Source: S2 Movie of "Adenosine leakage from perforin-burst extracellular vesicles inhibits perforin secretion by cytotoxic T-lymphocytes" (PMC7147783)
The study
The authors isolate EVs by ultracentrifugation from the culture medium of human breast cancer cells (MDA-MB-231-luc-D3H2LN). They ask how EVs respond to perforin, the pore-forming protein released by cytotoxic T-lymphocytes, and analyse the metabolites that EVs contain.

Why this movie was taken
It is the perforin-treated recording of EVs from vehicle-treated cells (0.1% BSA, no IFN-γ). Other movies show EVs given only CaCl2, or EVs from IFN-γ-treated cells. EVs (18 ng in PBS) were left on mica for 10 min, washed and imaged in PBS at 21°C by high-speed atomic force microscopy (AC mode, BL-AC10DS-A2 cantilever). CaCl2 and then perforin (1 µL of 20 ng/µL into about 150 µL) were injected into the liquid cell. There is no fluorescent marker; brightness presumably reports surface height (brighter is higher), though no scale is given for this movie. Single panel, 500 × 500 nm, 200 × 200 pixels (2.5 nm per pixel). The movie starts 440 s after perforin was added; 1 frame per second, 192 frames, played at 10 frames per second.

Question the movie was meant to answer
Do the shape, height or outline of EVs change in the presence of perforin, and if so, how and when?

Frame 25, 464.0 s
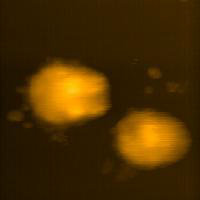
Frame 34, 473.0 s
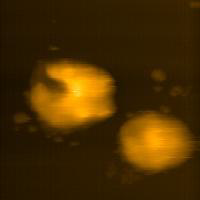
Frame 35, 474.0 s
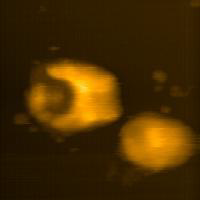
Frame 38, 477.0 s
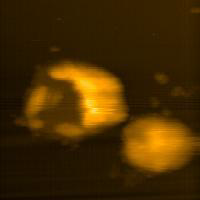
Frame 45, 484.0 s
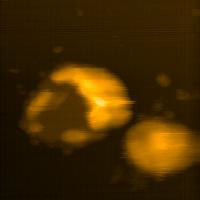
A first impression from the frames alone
A closed EV tears from a notch at its edge into an open basin beside a tall crescent, with no deflation beforehand. Frames: the vesicle holds its shape until about 470 s. A rim notch appears at 472 s, a cleft at 473 s, a smooth-edged basin at 474 s, and a crescent around a low, even floor by 477-478 s. Established knowledge: perforin pores are roughly 15-20 nm wide and would be expected to cause leakage and gradual sinking. Inference: the opening is a mechanical failure of the membrane much larger than any single pore. It may begin where the bilayer bends sharply at the mica contact line, with perforin lowering the rupture threshold. Tip tapping is the main rival explanation.

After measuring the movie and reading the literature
Surface-bound vesicle tears open from a shoulder notch
One tumour-cell vesicle stuck to mica in the presence of perforin kept its height for 30 seconds, then tore open within about five seconds from a small notch near its edge, leaving a patch about one membrane thick beside a taller remnant, much as adsorbed vesicles are already thought to rupture on a surface.

What caused this tear cannot be tested here: there is no inactive-perforin, unscanned or force-matched control, and each EV type was recorded once. What can be tested is the event itself, in one vesicle, and it is real.

For 31 s the larger vesicle keeps a peak near 32 nm without losing volume, and its neighbour is equally steady. The first loss above 4 nm is a small spot at 472 s, on the shoulder about 20-25 nm inside the outline; by 475 s some 9,500 nm2 is affected. It leaves an even floor about 5 nm high and a remnant that rises to about 37 nm. The footprint grows by half; imaged volume stays within about 16% of its starting value at either threshold. The membrane has probably spread on the mica as one bilayer, with the rest gathered aside; this is inferred from height.

The first reader's mechanical reading fits. Adsorbed liposomes are thought to open at high curvature and unroll onto the support (PMC2680641), and a 5 nm step is a bilayer on mica. Three parts need narrowing. An edge or shoulder start is seen in 3 of 4 open tears; the neighbour first dents near its middle. Absence of height loss beforehand is seen in 3 of 5 ruptures; S3 and S5 sink first. And volume retention is seen in only 1 of 4 measured events.

'No deflation' also applies only from 440 s. In the CaCl2-only movie, 3 of 3 vesicles sink by 3-7 nm per 100 s, without losing imaged volume. Two may be this very pair: the outline matches better than a mirrored control (0.90 against 0.74), but the debris around them differs and the authors seem to count them as separate vesicles. If they are the same, this vesicle lost about 30% of its volume before the movie began.

For perforin, 0 of 3 vesicles ruptured in CaCl2, but that movie is shorter and covers a fourfold larger area. Against sole credit, the authors write that EVs were destroyed depending on AFM setting, and tapping can damage vesicles.

The paper already shows this event frame by frame in Fig 1A, separates bursting from shrinkage, reports shrinkage only in IFN-γ EVs, and in its reviewer response separates the torn hole from a perforin pore. What remains is modest: floor height, spreading, onset position, and the sinking of control vesicles. This is an ordinary rupture, already published.

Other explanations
1. Tip-induced rupture. For: tapping can damage vesicles (PMC7396484); authors' caveat; S4's tear follows a scan-streak frame. Against: EV1 survived 32 s and EV2 180 s of this movie; first loss is a compact spot, not a scan line; 0 of 3 ruptured in S1, which is under-matched. 30% as main trigger.
2. Spontaneous rupture by adhesion. For: 3 of 3 EVs flatten in CaCl2 alone. Against: none ruptured in 307 s. 25% as main trigger.
3. The opening is an enlarged perforin pore or arc (a version of the perforin trigger). For: small first loss. Against: no ring resolved; authors could not see polymerisation. About 10%.
4. Display or drift artefact. Against: neighbour and particles unaffected; change is permanent; seen in two vesicles. Under 2%.
5. Strict contact-line origin. Against: EV1's first loss is 20-25 nm inside the imaged outline (tip broadening may exaggerate this); EV2's first dent, about 8.5 nm, is central beside a bulge, though EV2's right side lies near the image border. Not tested directly.

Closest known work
PMC7147783 (opened; source): same event and burst-versus-shrink distinction. PMC2680641 (opened): nearest mechanism; reviews rupture of adsorbed liposomes, pathway (ii) starts at highest curvature, unzips along the edge and rolls onto the substrate, citing AFM by Jass et al. (not opened). Differs: pure liposomes, silicon supports, no perforin. PMC7396484 (opened): vesicles flatten on surfaces; tapping can damage them. PMC3588056 (opened): bilayer 5 nm high on mica, partly fused vesicles. PMC6804747 (perforin pores in cells by AFM) and PMC4841516 (listeriolysin arcs by HS-AFM): search abstracts only, not opened. Left as new: only measurements on this one event (floor height, footprint growth, onset position) and the height loss of 3 of 3 control EVs.

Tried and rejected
Deflation before the tear: none in 31 s for EV1; the same kind of measure does find height loss in S1 (3 of 3), S3 (68 to 48 nm over 445 frames, then to 28 nm within about 15) and S5 (51 to 37 nm; volume 0.46 to 0.34 million nm3). Precursor before frame 33: none above 4 nm. General edge origin: EV2 fails it. Volume retention as a rule: fails in S3 (above 8 nm, 366 to 208 x10^3 nm3), S4 (1.08 to 0.66 million, though peak rose 56 to 78-86 nm) and S5 (0.35 to 0.20 million); EV2 not measurable (clipped and merged). Same-pair test: outline supports, debris and the paper's EV count speak against. The S1-late spacing average in a check was spoiled by merged regions; a check single frames were used. S3 heights come from an automatic tracker and are approximate.

